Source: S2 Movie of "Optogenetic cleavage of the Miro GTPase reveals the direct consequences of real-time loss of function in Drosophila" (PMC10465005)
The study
The authors built Split-Miro, a light-sensitive version of Drosophila Miro, a GTPase of the mitochondrial outer surface. It is made as two parts: an N-terminal part fused to LOV2, and a C-terminal part with Zdk1 and the mitochondrial targeting transmembrane domain. LOV2 and Zdk1 are a protein pair whose binding is sensitive to blue light.

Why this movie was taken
It is part of the basic characterisation of the tool in cultured Drosophila S2R+ cells, here with only the N-terminal part tagged. Grey is mCherry-Split-MiroN; the C-terminal part is present but untagged, so not visible. Live confocal imaging, single panel, before and after one 570-ms pulse of 488-nm light over an area set to cover a whole cell. When the pulse falls in the movie, and whether every cell in view received it, is not stated. The printed clock runs from 00:00 to 01:45, apparently min:s (about 1 s per frame; the methods give 0.5 fps). No scale bar.

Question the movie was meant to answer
Does the distribution of the mCherry-tagged part within the cell change around the blue-light pulse, and if so how and over what time?

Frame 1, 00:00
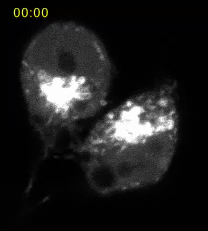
Miro sits in the mitochondrial outer membrane, held by a C-terminal transmembrane segment, and its GTPase and calcium-binding domains face the cytosol, where they help couple mitochondria to microtubule motors through adaptors such as Milton. In Split-Miro that link is cut and rejoined by LOV2 and Zdk1. In other work, Zdk1 binds LOV2 in the dark; blue light changes LOV2's shape and releases it, and the pair rebinds as LOV2 relaxes. A pulse should therefore free the mCherry-tagged N-terminal part into the cytosol, while the untagged C-terminal part stays on the mitochondria.

The tagged part now looks mostly tethered, as expected before light. In both S2R+ cells it is concentrated in a dense cluster with short tubules and rounded knobs at its edges, the shape of crowded mitochondria, though no separate marker confirms this. A weaker, even haze fills the rest of each cell, probably N-terminal protein without a partner, perhaps because it outnumbers the anchor. In the upper cell the haze surrounds a dark spot that may be a nucleolus, so some protein may also enter the nucleus.

The clusters are saturated, so moderate loss there could be hidden; the haze and the thin edge tubules should report release more faithfully.

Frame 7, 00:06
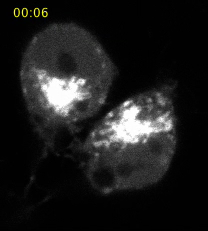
The Split-Miro halves still look joined: the mCherry-tagged N-terminal part stays on the mitochondria in both cells, with no sign yet of light-driven release. Release should dim the thin tubules at the cluster edges and raise the cytosolic haze. Instead the tubules stay bright, and those on the lower cell's flank facing its neighbour become clearer, while the haze barely changes. So the pulse has probably not come yet, though a small loss inside the saturated clusters would be hidden.

The mitochondria themselves shift slightly over these seconds. Knobs and short tubules at the lower cluster's edge change shape and position gradually, keeping their label, as expected of a protein held on a moving membrane. Some of this may be organelles entering or leaving the optical section: small puncta along the lower cell's far rim fade while deeper dark areas sharpen, which fits slight focal drift better than unbinding. This interval therefore serves as a tethered baseline.

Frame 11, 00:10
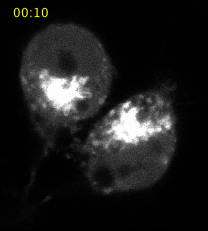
The N-terminal part still looks tethered to mitochondria, with no burst of release in either cell. The one place that could suggest unbinding is the lower cell's flank toward the thin processes: its tubules dim and break into separate knobs over about four seconds, and the saturated cluster edge draws in slightly. Protein freed there should spread through the cytosol and brighten the haze, yet the haze stays level or slightly dimmer, and the upper cell's cluster keeps its brightness. Mitochondria shifting or leaving the optical section, perhaps with a little bleaching, explain this better, although a small release cannot be excluded.

Fine structure also argues for attachment. In the upper cell, small puncta stand out more clearly along the flank away from its neighbour, and one body at the facing edge now looks like a faint ring, as expected if the protein coats the outside of a rounded mitochondrion, though it is near the resolution limit.

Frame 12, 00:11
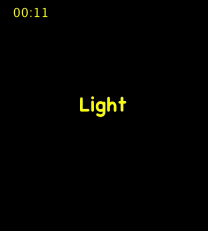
The blue-light pulse is marked here, so LOV2 in the illuminated area should now be switching state. The cells themselves are hidden by an inserted "Light" card, and the missing mCherry signal says nothing about where the protein is. The card settles one earlier doubt: the frames up to 00:10 are the pre-pulse baseline, so the dimming on the lower cell's flank was not a response to this pulse.

In other work, blue light makes LOV2's flavin bond to a nearby cysteine within microseconds, and its Jα helix then unfolds within milliseconds, so LOV2 loses its grip on Zdk1. The freed N-terminal part, no longer held to a membrane, could probably spread across the cell within seconds. If so, the next cell image should show dimmer tubules and a brighter haze together, while focal drift or bleaching would not brighten the haze as the tubules dim. If only one cell responds, the other probably escaped the pulse.

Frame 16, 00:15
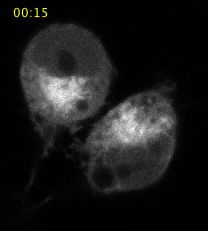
The blue-light pulse has released much of the mCherry-tagged N-terminal part from the mitochondria and into the cytosol. The once saturated clusters are dimmer and grainy, and the sharp edge tubules and knobs have largely dissolved into a brighter surrounding cytoplasm. Bleaching or focal drift would not produce that opposite pair of changes. Both cells respond, so both probably received enough light. The card covers 00:11–00:14, so this first image comes at most about 4 seconds after the pulse by the printed clock; the early steps are hidden. Such speed fits other work in which LOV2 and its Zdk partner part within a fraction of a second (PMC8313864).

The freed protein fills the cytosol around dark round bodies, probably vacuoles or other organelles that exclude it. In the upper cell, the region around the presumed nucleolus is now clearly dimmer than the cytoplasm, which supports it being the nucleus; the large fusion probably crosses nuclear pores slowly. The lower cell has a similar large, evenly dim region, probably its nucleus, and the strip of cytosol beyond it has not brightened yet, as if the released protein has still to spread around the nucleus. The remaining bright clusters may hold unreleased protein, or protein already rebinding as LOV2 relaxes.

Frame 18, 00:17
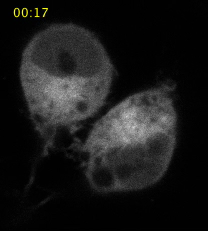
The freed N-terminal part is still leaving the mitochondria and spreading through the cytosol, so release outpaces rebinding. In both cells the clusters dim at each step while the surrounding cytoplasm brightens and evens out, which bleaching alone would not do. That weakens my earlier suggestion that the remaining clusters were already rebinding. The upper cell's cluster has nearly blended into the cytosol, while the lower cell keeps patchy bright spots, perhaps because it received less light or has more protein still attached.

LOV2 switches in milliseconds, so this spread over seconds is probably limited by slower Zdk1 dissociation, or by repeated recapture in the crowded cluster.

The upper cell's nucleus now has a sharp boundary, with a thin rim of brighter cytosol around it. Its interior does not brighten, supporting poor nuclear entry on this timescale. Small dark bodies emerging within the fading cluster are probably organelles that exclude the soluble protein.

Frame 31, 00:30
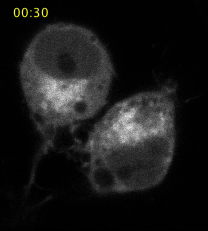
The released N-terminal part is now returning to the mitochondria, so the balance has tipped from release to rebinding. Dispersal peaked at about 00:19–00:20, when the upper cell's cluster was nearly lost in the cytosol, whose signal there stood about 1.6 times that of the nucleus. From about 00:21 both clusters brighten steadily, and by about 00:24 they also look sharper, while the surrounding cytoplasm dims. Bleaching could add to the dimming but cannot brighten the clusters, and focal drift would be unlikely to do so in both cells together.

The protein regathers where the clusters sat before, as expected if the untagged Zdk1 anchors never left the mitochondria. Diffusion takes only seconds, so the gradual return is probably paced by LOV2 molecules relaxing one by one. In other work, purified wild-type LOV2 relaxes with a time constant of about 80 s (PMC3903614), and LOV2 tools in living cells can relax several times faster (PMC7547724). Recovery is partial: the clusters are patchy, and few edge knobs have reappeared.

The lower cell's large, evenly dim region stays unfilled, which strengthens the reading that it is the nucleus.

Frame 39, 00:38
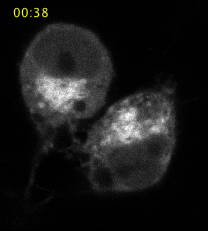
The N-terminal part keeps returning to the mitochondria, about 27 seconds after the card appeared, as more LOV2 relaxes and rebinds the untagged Zdk1 anchors. Both clusters brighten gradually, with no sudden jump, while the surrounding cytosol dims. The upper cell's nucleus serves as a rough internal control: since 00:30 it has lost only about 5%, while the cytosol around it has lost 12% or more. General bleaching should dim both alike, so most of the cytosolic loss is probably recapture. The nuclear boundary is softening but has not gone; the cytosol is still about 1.3–1.4 times as bright as the nucleus, against about 1.15 before light, so a released pool remains. The thin processes between and below the cells also dim, which suggests that they too are losing soluble protein.

Mitochondria outside the dense clusters may be recapturing protein as well. An isolated knob beside the upper cluster stands out, and small knobs and short tubules re-emerge along the lower cell's rim and on its flank toward the thin processes. Anchors may therefore remain on scattered mitochondria too, though movement into focus could also make single bodies brighten. Recovery still looks incomplete, because the clusters remain grainier than the saturated masses before light.

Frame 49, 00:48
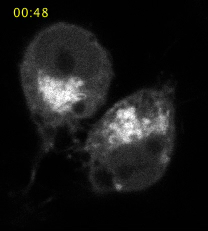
About 37 seconds after the card appeared, the N-terminal part is still being recaptured by the mitochondria, and individual organelles are becoming legible again. Both clusters brighten and gain sharper edges while the cytosol dims gradually. In the upper cell the cytosol is now about 1.2–1.3 times as bright as the nucleus, close to the pre-light ratio of about 1.15, so only a minor part of the released pool probably remains there. The nucleus also dims, by about 7% since 00:38, suggesting some bleaching or slow exchange.

At the upper cluster's edge, a narrow hairpin or flattened loop sharpens beside the dark vacuole-like body, probably a bent or swollen mitochondrion outlined by its outer membrane. On the lower cell's rim, two compact spots brighten over several seconds, one beside the large dark body and one flanking the nucleus. They could be peripheral mitochondria regaining protein or drifting into focus. Focus or movement clearly matters: the isolated knob by the upper cluster has faded, as have several puncta on the lower cell's flank, although recapture continues overall.

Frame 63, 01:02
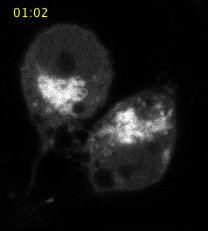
About 51 seconds after the card appeared, recapture of the N-terminal part is nearly complete and slowing, as expected when few lit LOV2 molecules remain to relax. Both clusters look only slightly brighter than at 00:48, and the cytosol is a little dimmer. In the upper cell the cytosol is again only about 1.2 times as bright as the nucleus, as before light, so further dimming can no longer be credited to recapture over bleaching.

Most of the visible change now comes from the mitochondria themselves. The upper cluster's hairpin opens into a rounded loop with a darker centre, consistent with label on the outside of a curved or swollen mitochondrion. In the lower cell, the cluster sends an arm toward the flank by the thin processes, and a thin tubule sharpens at the opposite end. The spot on the lower cell's rim stretches, shifts along the rim and shortens again, while the one beside the large dark body fades by about 00:55. That favours movement or focus over binding for these spots. A short rod brightens in a thin process, perhaps a lone mitochondrion.

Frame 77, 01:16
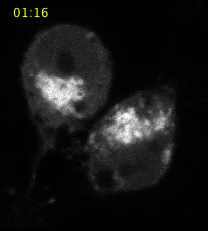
About 65 seconds after the card appeared, the N-terminal part is close to a new steady state, with most of it apparently back on mitochondria. Since 01:02 the clusters, cytosol and nucleus have all dimmed a little, roughly 3–10%, which fits slow bleaching better than binding or release. In the upper cell, an even haze again spans cytosol and nucleus around the dark nucleolus, much as before light, so the light-released excess is probably almost gone and the remaining haze may be protein without a partner. The clusters still look grainier than the saturated baseline; bleaching, focus or a little unbound protein could each explain that.

The mitochondria keep rearranging with their label attached. The upper cluster's loop tightens into a small ring, while the lower cluster's arm toward the thin processes shortens and its centre becomes more compact. The body on the lower cell's rim beside the nucleus brightens by about a quarter and at times looks like a small ring, and patches brighten on the flank by the thin processes. From about 01:09 a spot also brightens at the upper cell's far rim. It has no visible track from the cluster, so that mitochondrion, if it is one, probably entered the optical section rather than travelling there.

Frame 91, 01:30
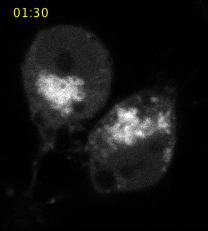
About 79 seconds after the card appeared, the N-terminal part shows no clear net movement between mitochondria and cytosol, so release and rebinding seem to have settled into balance. The clusters in both cells and the even haze dim by a similar few percent, in the upper cell's nucleus as well as its cytosol. That parallel dimming looks more like slow bleaching than further recapture.

The remaining changes are local and probably reflect mitochondria moving with their label. The lower cell's cluster gradually separates into sharper lobes with darker gaps between them, and the upper cluster's small ring loses its dark centre, perhaps by turning or leaving focus. The upper cell's rim spot dims but remains. The lower cell's flank patch disperses and the body on its opposite rim, beside the nucleus, fades from its peak, while a new spot appears near that cell's far edge by about 01:28. Such opposite changes within seconds fit organelles crossing the optical section better than a cell-wide change in LOV2–Zdk1 binding.

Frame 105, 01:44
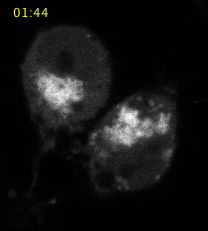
About 93 seconds after the card appeared, the N-terminal part remains in balance between mitochondria and cytosol. Both clusters and the even haze have dimmed together by about 5–8% since 01:30, so the share on mitochondria is unchanged; this is probably slow bleaching. There is no second release, so the tethered state appears stable once LOV2 has relaxed. Across the movie, one pulse produced extensive release by the first image after the card, peak dispersal at about 00:19–00:20 and a return that was half complete about 13 seconds later and about nine-tenths complete by 00:56–01:00. Whether recovery is full stays open, because the baseline clusters were saturated and some bleaching is likely.

Individual mitochondria still move or cross the optical section. The upper cluster's small ring briefly regains its dark centre at 01:32, then blurs and dims, supporting a turn or focus change. The lower cell's recent edge spot dims but persists, while from about 01:38 a short, curved body or pair of spots brightens on its flank toward the thin processes, probably one or two mitochondria. These opposite local changes do not suggest a shift in LOV2–Zdk1 binding.

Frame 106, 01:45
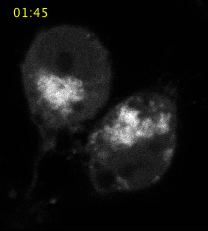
The N-terminal part stays in the same balance between mitochondria and cytosol about 94 seconds after the card appeared. Over this last second, the clusters in both cells keep their outlines and brightness, and the haze across cytosol and nucleus is unchanged beyond the slow overall dimming, so there is no sign of further net release or recapture.

Only small peripheral bodies in the lower cell differ slightly, such as the curved one on the flank toward the thin processes, which now looks more like a short streak. A mitochondrion turning, a slight focal change or noise could each produce this. Changes this small between neighbouring frames are not evidence of altered LOV2–Zdk1 binding.

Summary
Miro links mitochondria to the motor machinery from their outer membrane. In Split-Miro, LOV2–Zdk1 binding holds the N-terminal part to the anchored C-terminal part. In other work, blue light loosens this pair, and it rebinds as LOV2 relaxes in the dark.

From 00:00 to 00:10, mCherry-Split-MiroN stayed concentrated in dense, mitochondria-like clusters in both S2R+ cells, with a weak haze elsewhere. The "Light" card covers 00:11–00:14 and marks the pulse. By 00:15 the clusters had dimmed and the cytosol around them had brightened, so much of the protein had been released; the lower cell's far cytosol filled a few seconds later. Dispersal peaked around 00:19–00:20. From about 00:21 the protein regathered at the same sites while the cytosol dimmed, as expected if the untagged anchors stayed on mitochondria; in the companion movie with a tagged anchor, the C-terminal part does stay there. The return was half complete about 13 s after it began and about nine-tenths complete by 00:56–01:00. From about 01:02 clusters, cytosol and nucleus dimmed together by a few percent at a time, probably by bleaching, while the balance held to 01:45. LOV2 relaxation probably set the pace of the return. Throughout, individual mitochondria shifted or crossed the optical section.

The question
Yes. The tagged part moves from mitochondria-like clusters into the cytosol after the pulse and then largely returns. By the printed clock, release is extensive within 1–4 s of the pulse, peaks about 4–5 s after the first image that follows the card, begins to reverse within a further 1–2 s, and is mostly undone by about 01:00. In the upper cell, cytosol was about 1.15 times as bright as nucleus before light, 1.6 at the peak and about 1.2 by 01:02. The movie answers clearly that redistribution is fast and reversible: compare 00:00–00:10, 00:15–00:20, 00:38 and 01:02–01:45. It answers only partly how complete release and recovery are, because the baseline is saturated, the card hides the first seconds and some bleaching is likely. There is no mitochondrial marker or light-free control. The times rest on the printed clock. The companion movie's clock advances 2 s per frame, as 0.5 fps requires; if this movie was taken at that rate too, the frame-to-frame times here would double.

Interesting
1. Before light, the haze was nearly equal in nucleus and cytosol, yet released protein brightened only the cytosol. The intact fusion may cross nuclear pores slowly; the nuclear signal could be long-equilibrated protein or a smaller mCherry fragment. I am confident of the contrast, less so of the cause. A nuclear marker, sustained light and a blot for fragments would test it.

2. Release kept growing for 4–5 s after the first image that follows the card, although LOV2 switches in milliseconds, and the lower cell kept patchy bright spots. Slow unbinding or recapture by crowded anchors could explain this. Moderate confidence. Varying light dose and anchor level, with faster imaging, would test it.

3. Recapture was fast: its time constant of roughly 17–20 s by the clock is shorter than the 80 s of purified LOV2 (PMC3903614), though LOV2 tools in cells can relax up to 11 times faster than expected from purified protein (PMC7547724). In the companion movie, with a tagged anchor and several 488-nm images, the return was only half complete after about a minute and a half. Anchor abundance, light dose or an uncertain clock could explain the gap. Moderate confidence. Varying pulse length and anchor level at a known frame rate would test it.

4. After recovery, the clusters looked grainier, with fewer edge knobs, and the lower cluster separated into lobes. Brief loss of Miro's N-terminal part might alter mitochondrial arrangement, as the authors report under minutes of blue light in a companion movie, but loss of saturation, bleaching, focus or ordinary movement could explain it here. Low confidence. A separate mitochondrial marker, z-stacks, unilluminated cells and a light-insensitive LOV2 control would test it.

